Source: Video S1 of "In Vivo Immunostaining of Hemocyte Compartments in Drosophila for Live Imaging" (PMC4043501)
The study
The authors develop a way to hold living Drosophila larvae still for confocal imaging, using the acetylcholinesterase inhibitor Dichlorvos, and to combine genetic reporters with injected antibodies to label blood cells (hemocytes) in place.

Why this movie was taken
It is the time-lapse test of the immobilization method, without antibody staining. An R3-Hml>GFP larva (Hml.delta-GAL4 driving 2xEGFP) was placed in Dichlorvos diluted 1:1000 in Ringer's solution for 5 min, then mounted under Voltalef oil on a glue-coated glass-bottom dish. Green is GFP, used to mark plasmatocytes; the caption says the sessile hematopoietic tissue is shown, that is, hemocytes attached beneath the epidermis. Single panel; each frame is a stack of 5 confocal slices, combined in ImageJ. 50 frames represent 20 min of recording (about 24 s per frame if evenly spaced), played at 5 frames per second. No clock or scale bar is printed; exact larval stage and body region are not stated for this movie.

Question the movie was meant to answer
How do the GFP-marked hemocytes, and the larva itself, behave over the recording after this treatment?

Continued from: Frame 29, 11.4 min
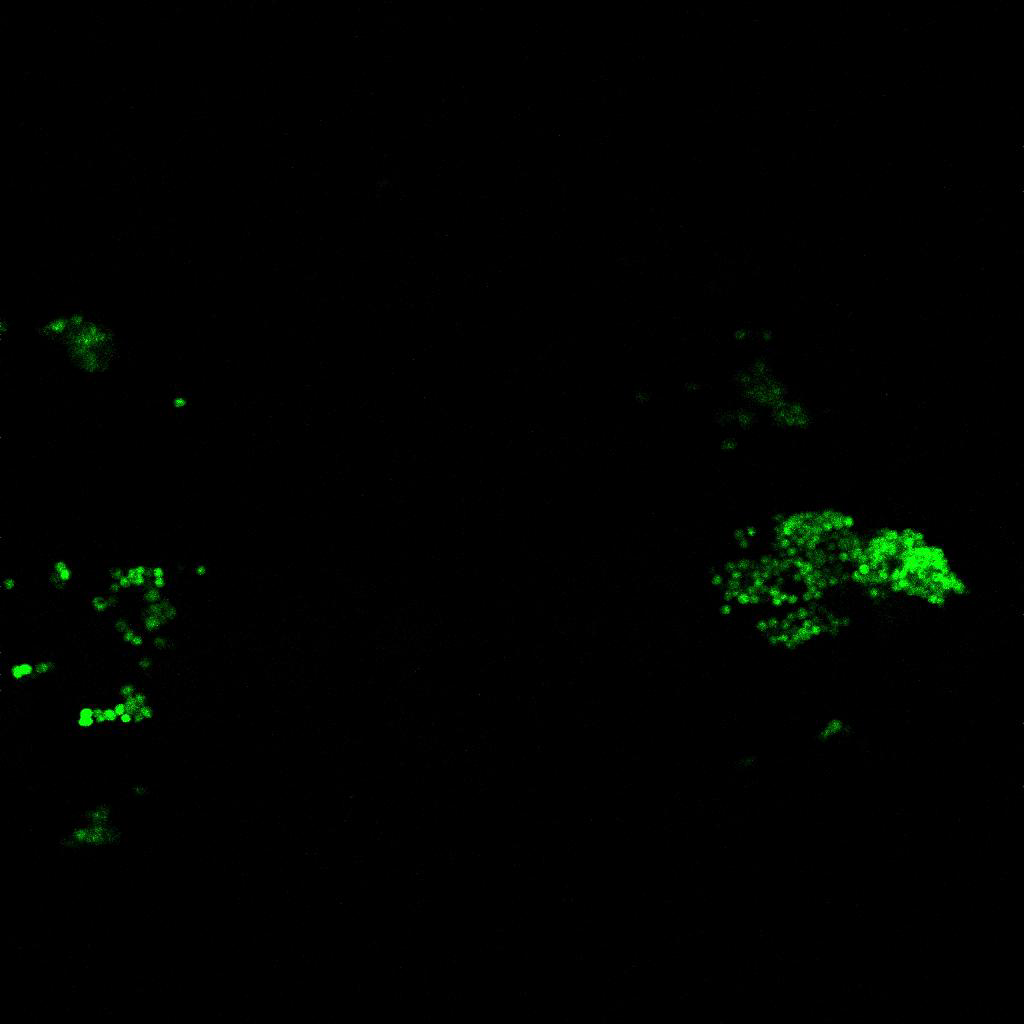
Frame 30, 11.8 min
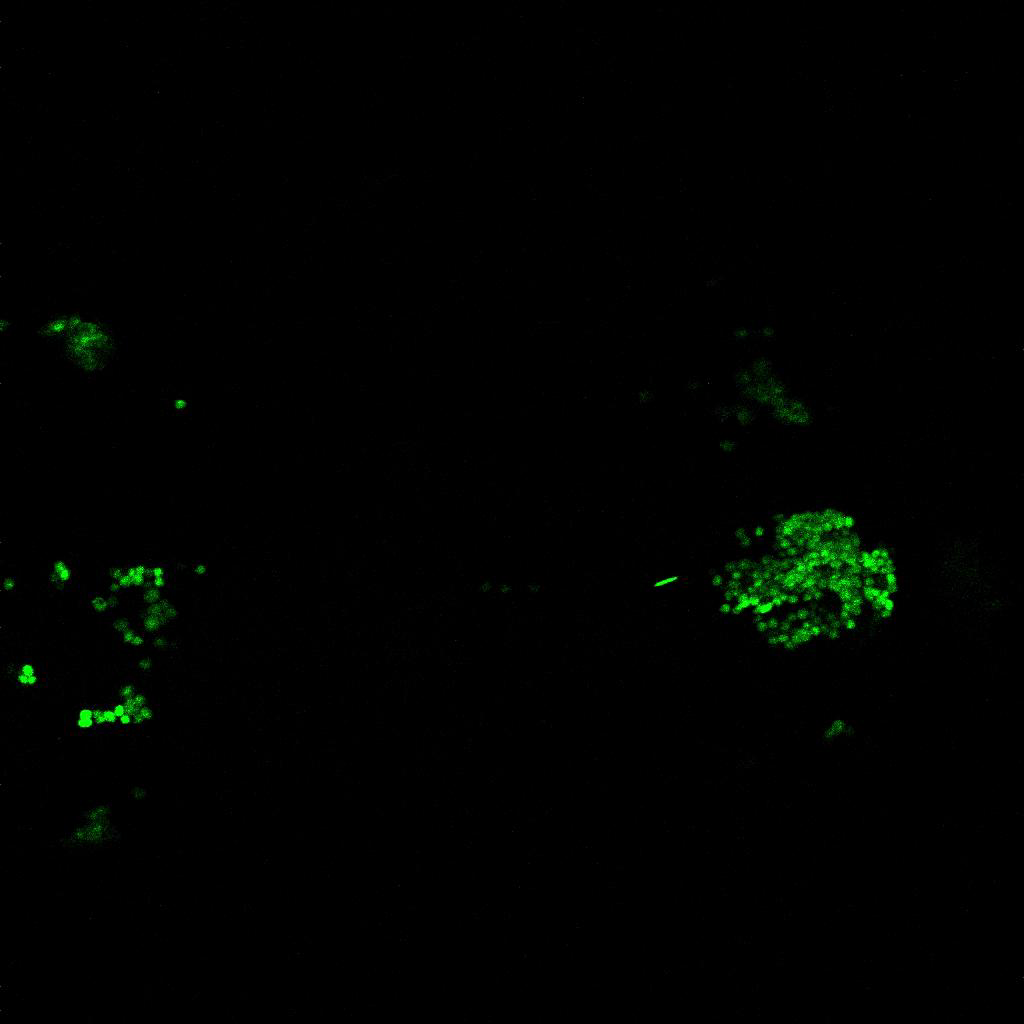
Loose plasmatocytes are still being swept through the patch region, and many now seem to slide across its inner face. The packed mass that touched the patch on the side away from the other segment is gone within 24 s, so that contact was not firm adhesion. A thinner, curved arc of cells lines that edge instead, while cells fill several of the patch's gaps. Its original margin cells keep their places, so the patch has probably been overlaid by arrivals, seen together in the stack, rather than contracting. A faint haze where the mass's outer part lay suggests that some cells sank below focus.

On the side facing the other segment, one bright oblique streak is probably a plasmatocyte caught moving during the scan, and faint blurred spots farther along may be deeper cells. The other segment's loose clump swings inward and folds into a compact trio, while the neighbouring chain stays fixed. Internal flow or organ movement therefore remains the likeliest driver, since the body wall barely shifts.

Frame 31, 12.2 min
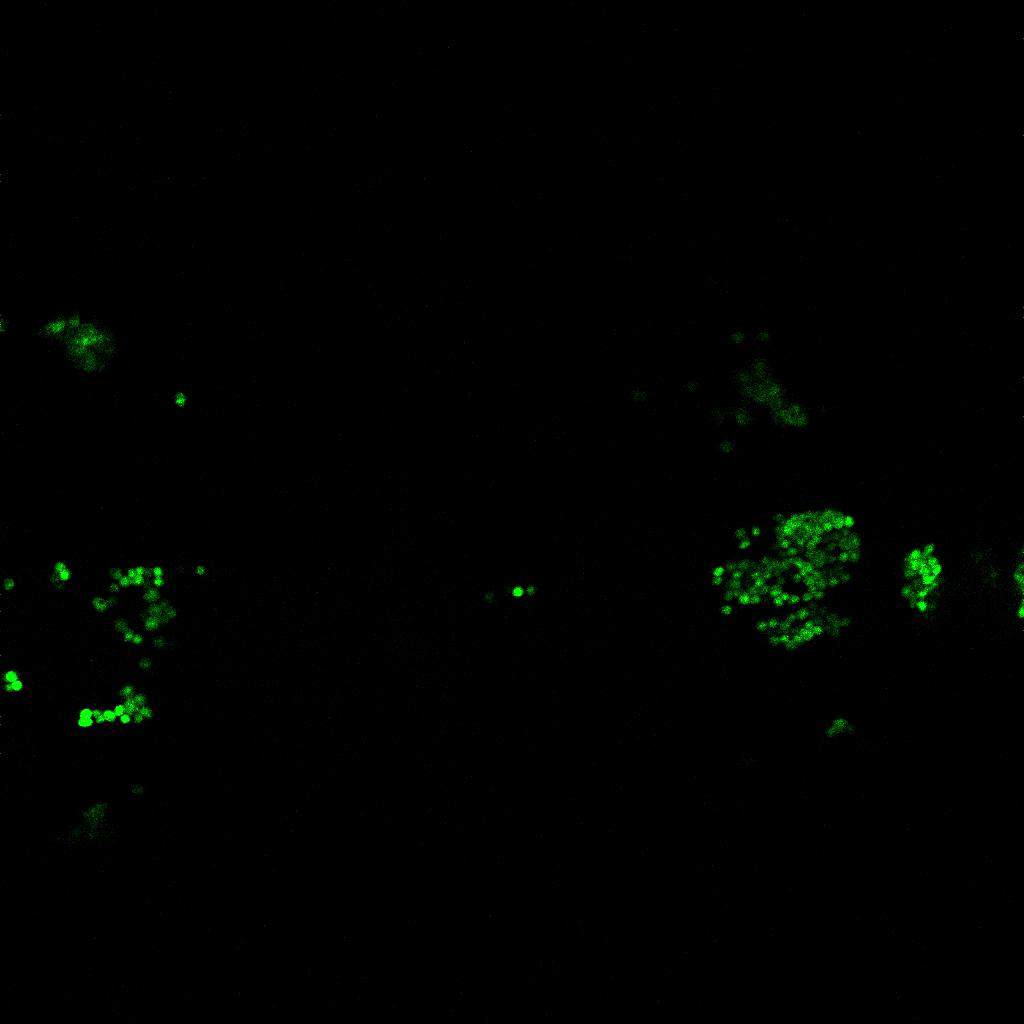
The sliding plasmatocytes have cleared the sessile patch, leaving its own cells attached. Within 24 s most of the cells filling its gaps are gone and its open spaces return among largely familiar neighbours. This supports the overlay reading: the patch had not contracted, and most visitors did not adhere. A few cells newly bright or newly visible on the margin facing the other segment could be stragglers, but one frame cannot show whether they will stay.

The curved arc also leaves the patch edge. A compact clump of perhaps two dozen cells now sits several cell diameters beyond it, with more bright cells at the far margin. These are probably the arc and overlay cells carried off together, though they cannot be traced individually. Meanwhile the other segment's trio swings more than a cell diameter the opposite way beside its fixed chain, so one uniform current is unlikely; sloshing hemolymph or a shifting organ fits better.

Between segments, one cell brightens beside faint companions, either a new arrival or a deeper cell pushed into focus.

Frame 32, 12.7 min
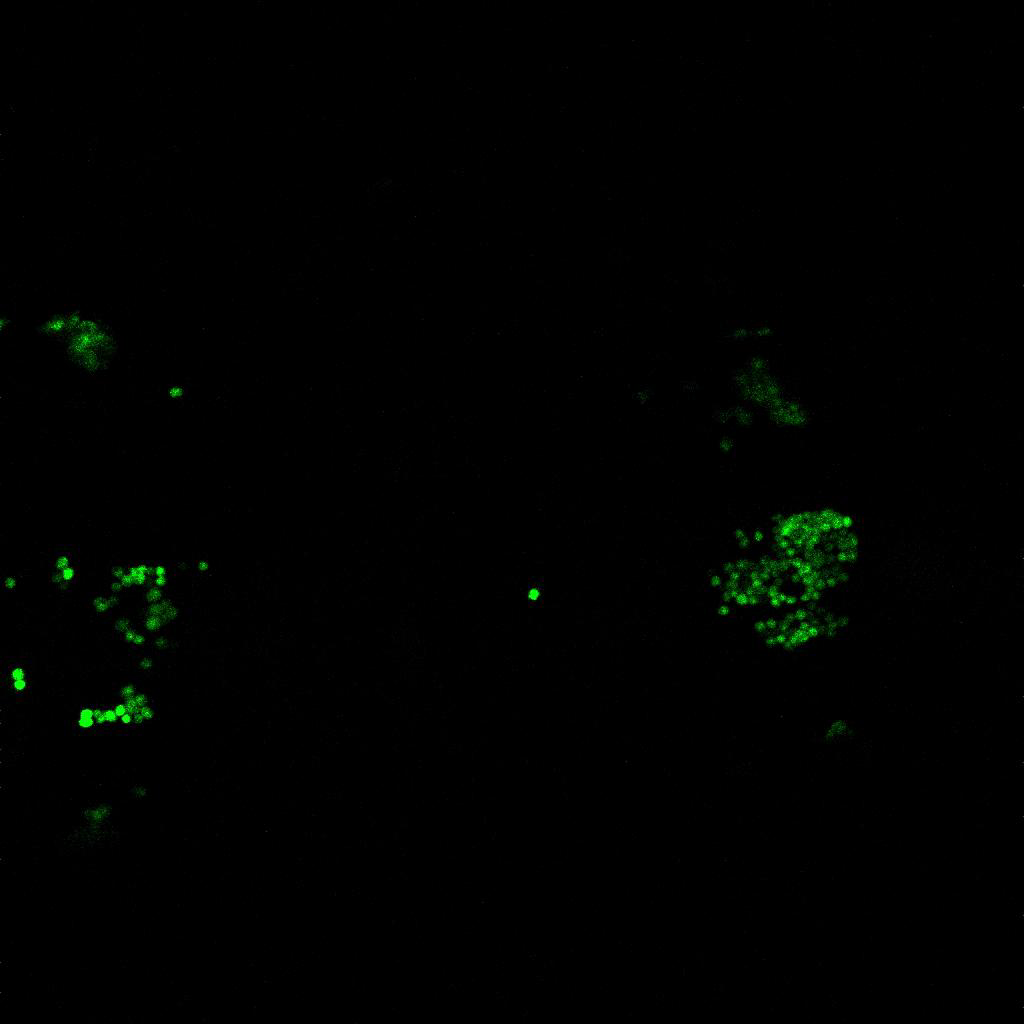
The sweep of loose plasmatocytes has left this part of the imaged layer, and the sessile patch seems to have kept few, if any, of them. Within 24 s the compact clump beyond the patch and the bright cells at the far margin both disappear, carried onward or sunk below the imaged depth. The brightest possible straggler on the margin facing the other segment also goes, leaving a dimmer cell nearby, so it probably had not adhered. The patch's own cells keep their neighbours and gaps, shifting by only a fraction of a cell diameter. Attachment therefore seems to need more than brief contact, which may protect the resident population during such surges.

Flow has not wholly stopped. Between segments, one bright cell now lies over a cell diameter nearer the patch, either displaced or a faint companion raised into focus. The other segment's trio shows as a pair after a small inward shift, probably by overlap, while its neighbouring chain stays fixed.

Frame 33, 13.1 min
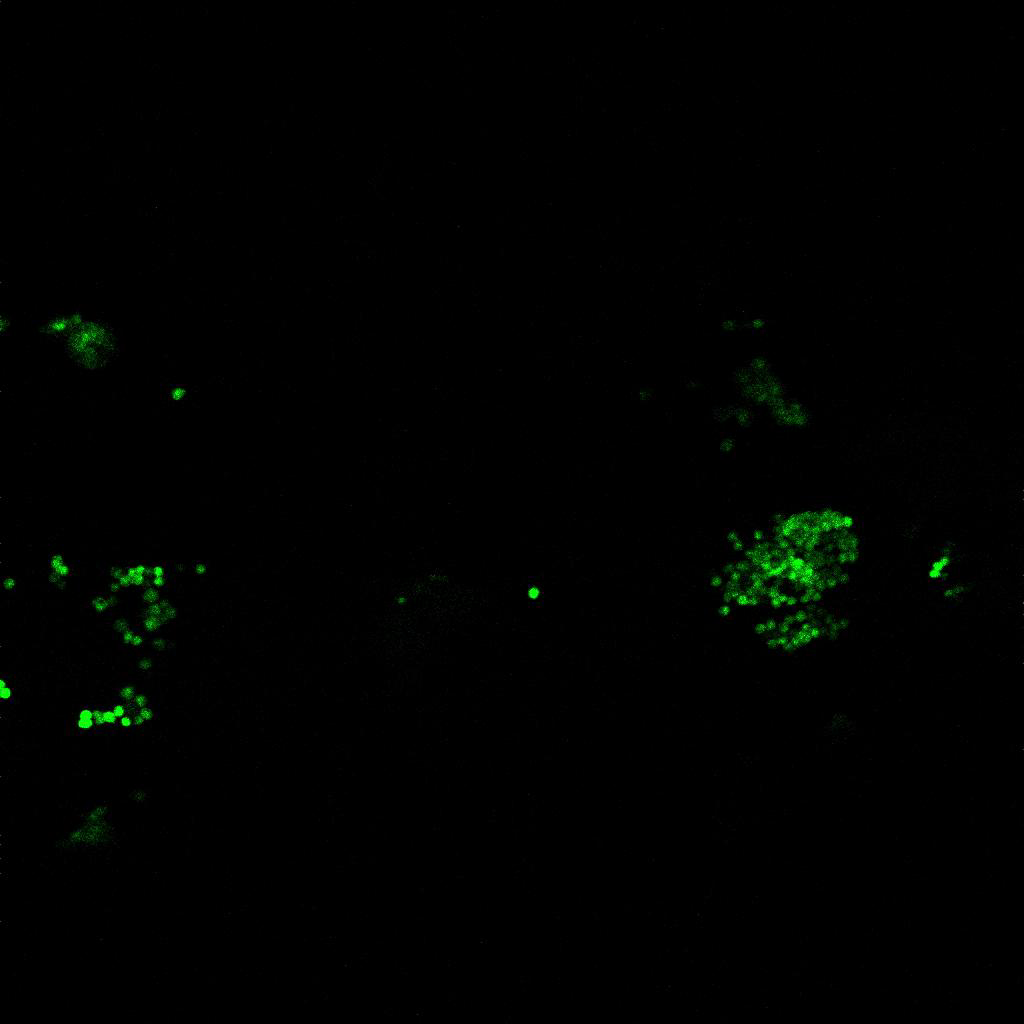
A second, smaller wave of loose plasmatocytes is probably reaching the sessile patch, so the clearing at 12.7 min was a lull rather than the end of the surge. Within 24 s, several brighter cells appear over the patch's centre and partly cover its open spaces, while the margin cells keep their places. As before, this fits visitors sliding across the inner face better than contraction, and division is far too slow. Beyond the patch, on the side away from the other segment, a short oblique row of bright cells and a dimmer streak appear, probably cells caught in transit.

The other segment's bright pair swings outward by more than a cell diameter while its neighbouring chain stays fixed, again pointing to intermittent internal flow or organ movement. The bright cell between segments barely moves, so it may be briefly caught or sheltered from flow. Faint signal behind it suggests deeper cells approaching focus. Small flank shifts and dimming near the patch fit slight body-wall rocking.

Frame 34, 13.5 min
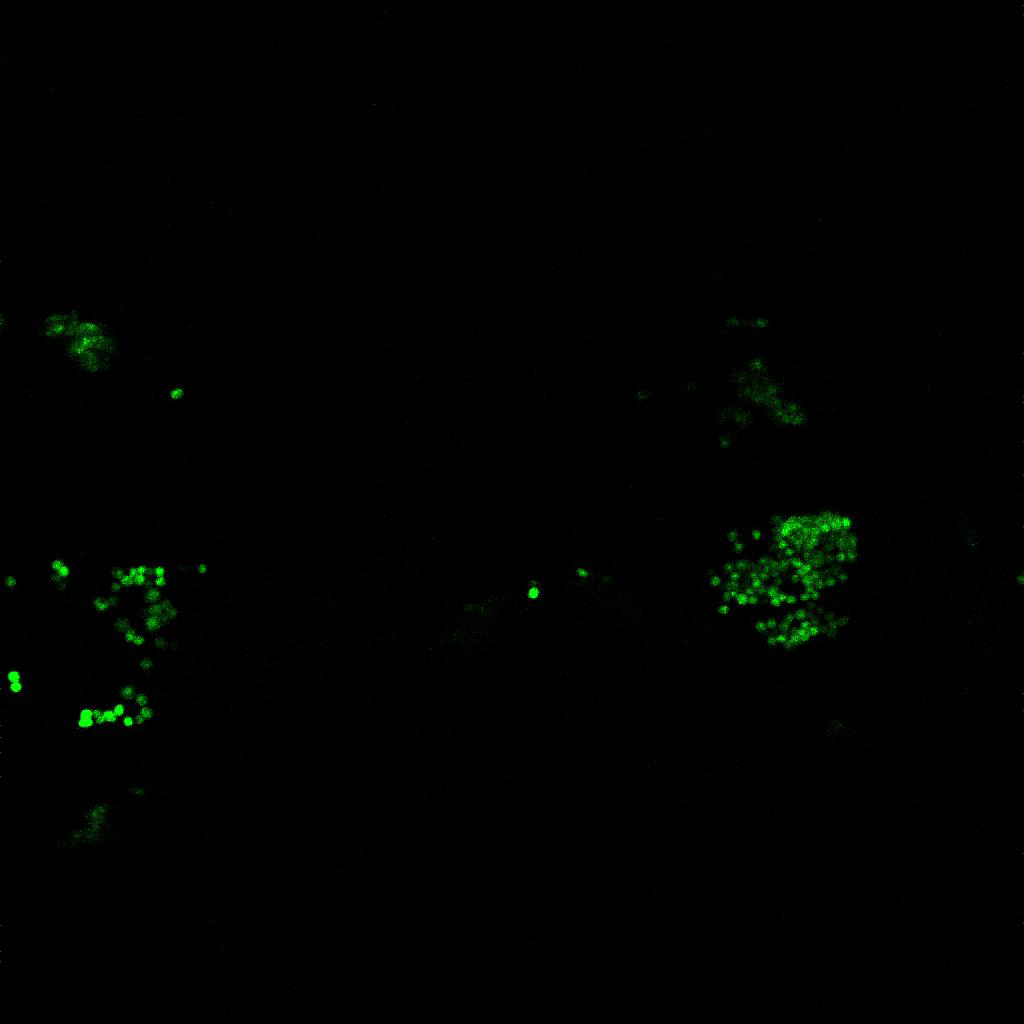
The second wave has mostly passed over the sessile patch without leaving many cells behind. Within 24 s the brighter cells over its centre are gone and the open spaces they covered return among familiar neighbours, again fitting visitors sliding across the inner face. The short oblique row beyond the patch also vanishes, so those cells moved on or sank out of focus.

Between segments, the bright plasmatocyte has hardly moved since 12.7 min, while a new cell appears several diameters closer to the patch and the faint, deeper signal now lies nearer the patch too. Holding still while its surroundings change makes attachment, or at least snagging, likelier for this cell, and it shows that flow does not carry every isolated cell away. The other segment's bright pair swings back inward by about a cell diameter beside its fixed chain. This reversal supports sloshing hemolymph or a shifting organ, while the paralysed body wall stays nearly still.

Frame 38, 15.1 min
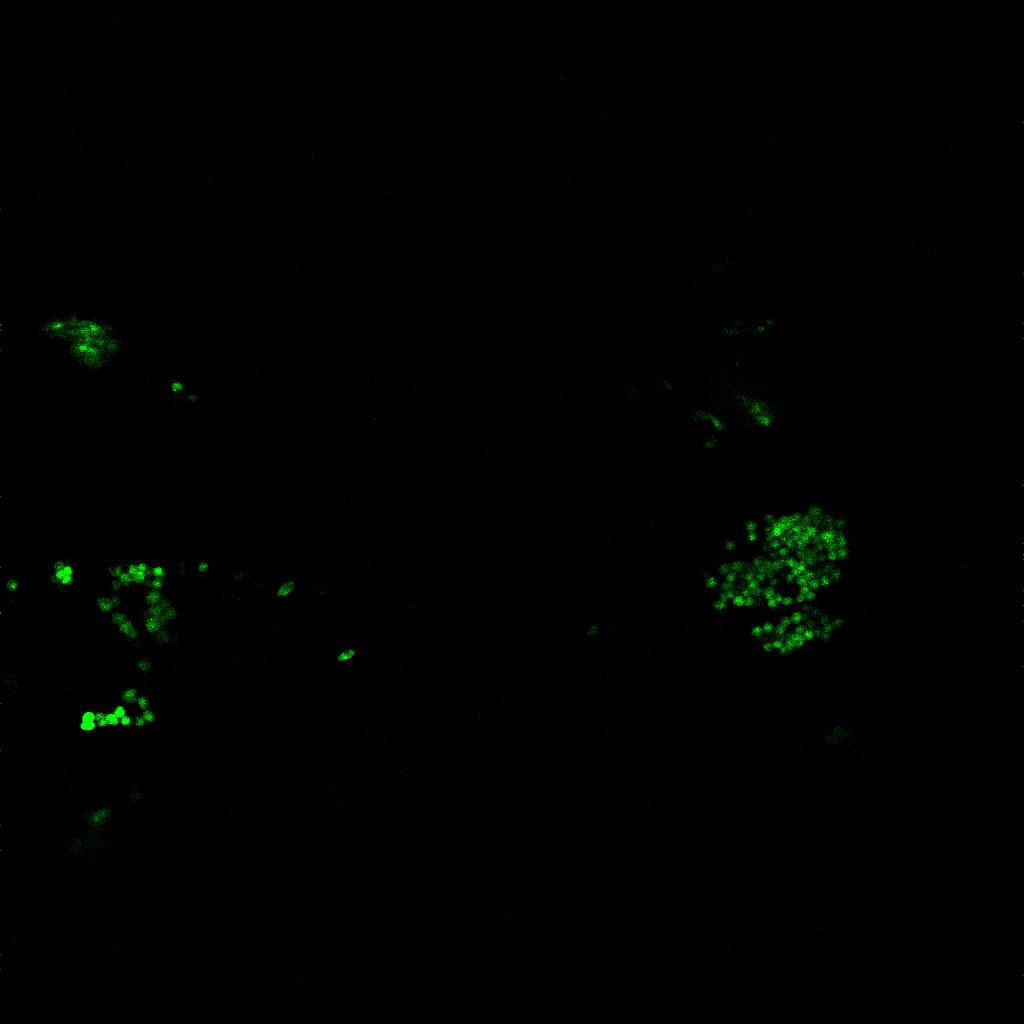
Most of this interval is a lull, but at its end a sharp local pull or push reaches the body wall around the dense patch. Between 14.7 and 15.1 min the sessile plasmatocytes shift toward the other segment by up to about a cell diameter, and the patch's straight upper margin becomes rounded. The flank cells above it move two to three diameters the same way, while the other segment's fixed chain hardly moves. Whole-larva drift would move both segments, so a residual muscle twitch or organ pressure is likelier. Paralysis therefore looks incomplete here, yet the patch stays together.

Loose cells keep passing through. The bright cell between segments is gone by 13.9 min, so it was at most briefly snagged. Isolated cells then come and go, including two elongated ones at 15.1 min that are probably blurred by motion. The other segment's bright pair pivots at 14.7 min with dim companions, then disappears, either detached or swung beyond the imaged region.

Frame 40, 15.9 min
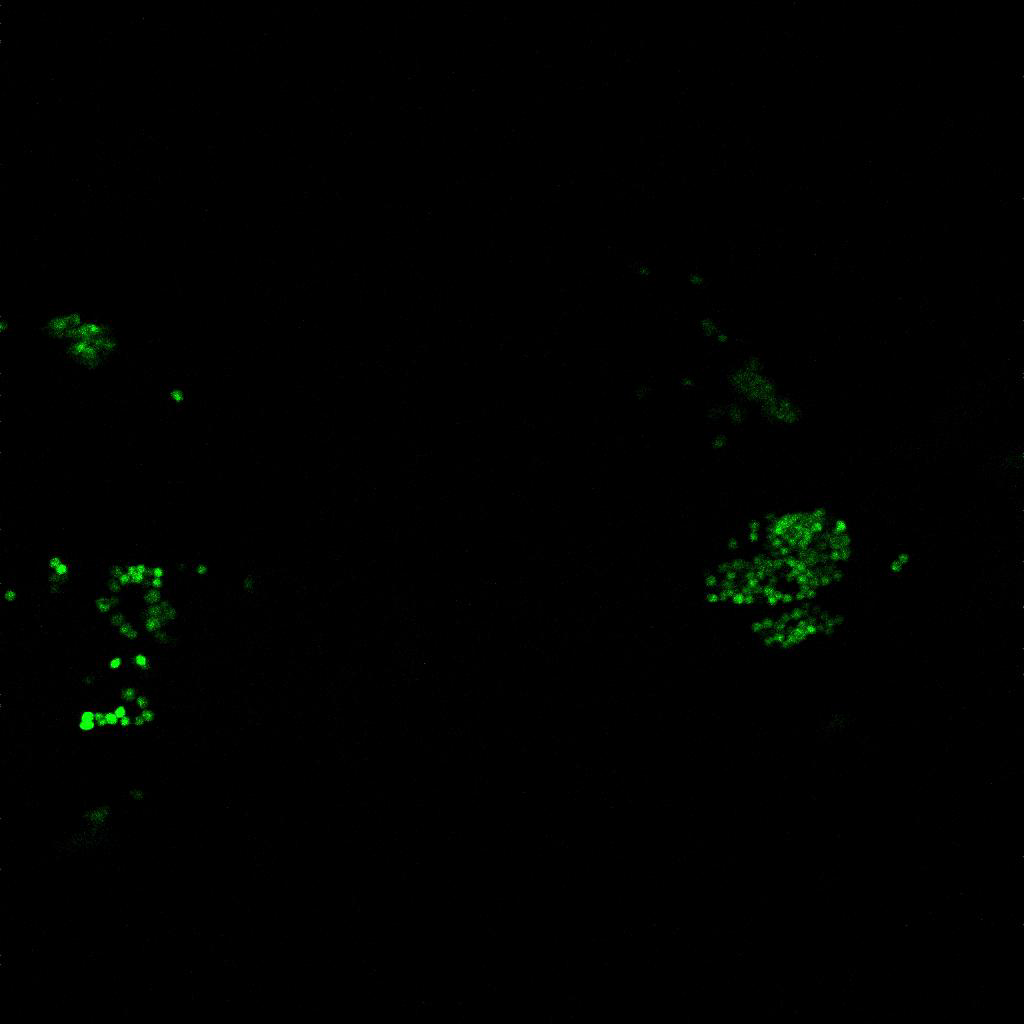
The dense patch has not sprung back from the pull at 15.1 min, although the flank beside it has partly recoiled. The sessile plasmatocytes hold most of their displacement among familiar neighbours, with the patch's lower part moving up by about half a cell diameter. The flank cells above it change from streaky fragments to a broad, soft-edged cluster by 15.5 min, which suggests that they were moving during the previous scan. By 15.9 they have returned about one cell diameter of the two to three they moved, and they dim while isolated cells appear higher on the flank, fitting slight local rolling. A short pull followed by incomplete recovery, from altered muscle tone or organ pressure, fits both places better than a twitch that fully relaxes.

A cell that had stood about one diameter off the patch's lower margin closes up against it by 15.5 min and stays at 15.9. The pull may have shifted its footing, or it may have crawled the last stretch.

Loose cells keep turning over. The two elongated cells between segments vanish within 24 s, while at 15.9 min a pair arrives beyond the patch. Two bright cells also appear just above the other segment's unmoved chain; they might be its lost pair, but identity cannot be traced. The bright cell on the patch's upper corner from 15.5 min sits where a bright corner cell stood before the pull, so it is probably that resident back in view, not a new arrival.

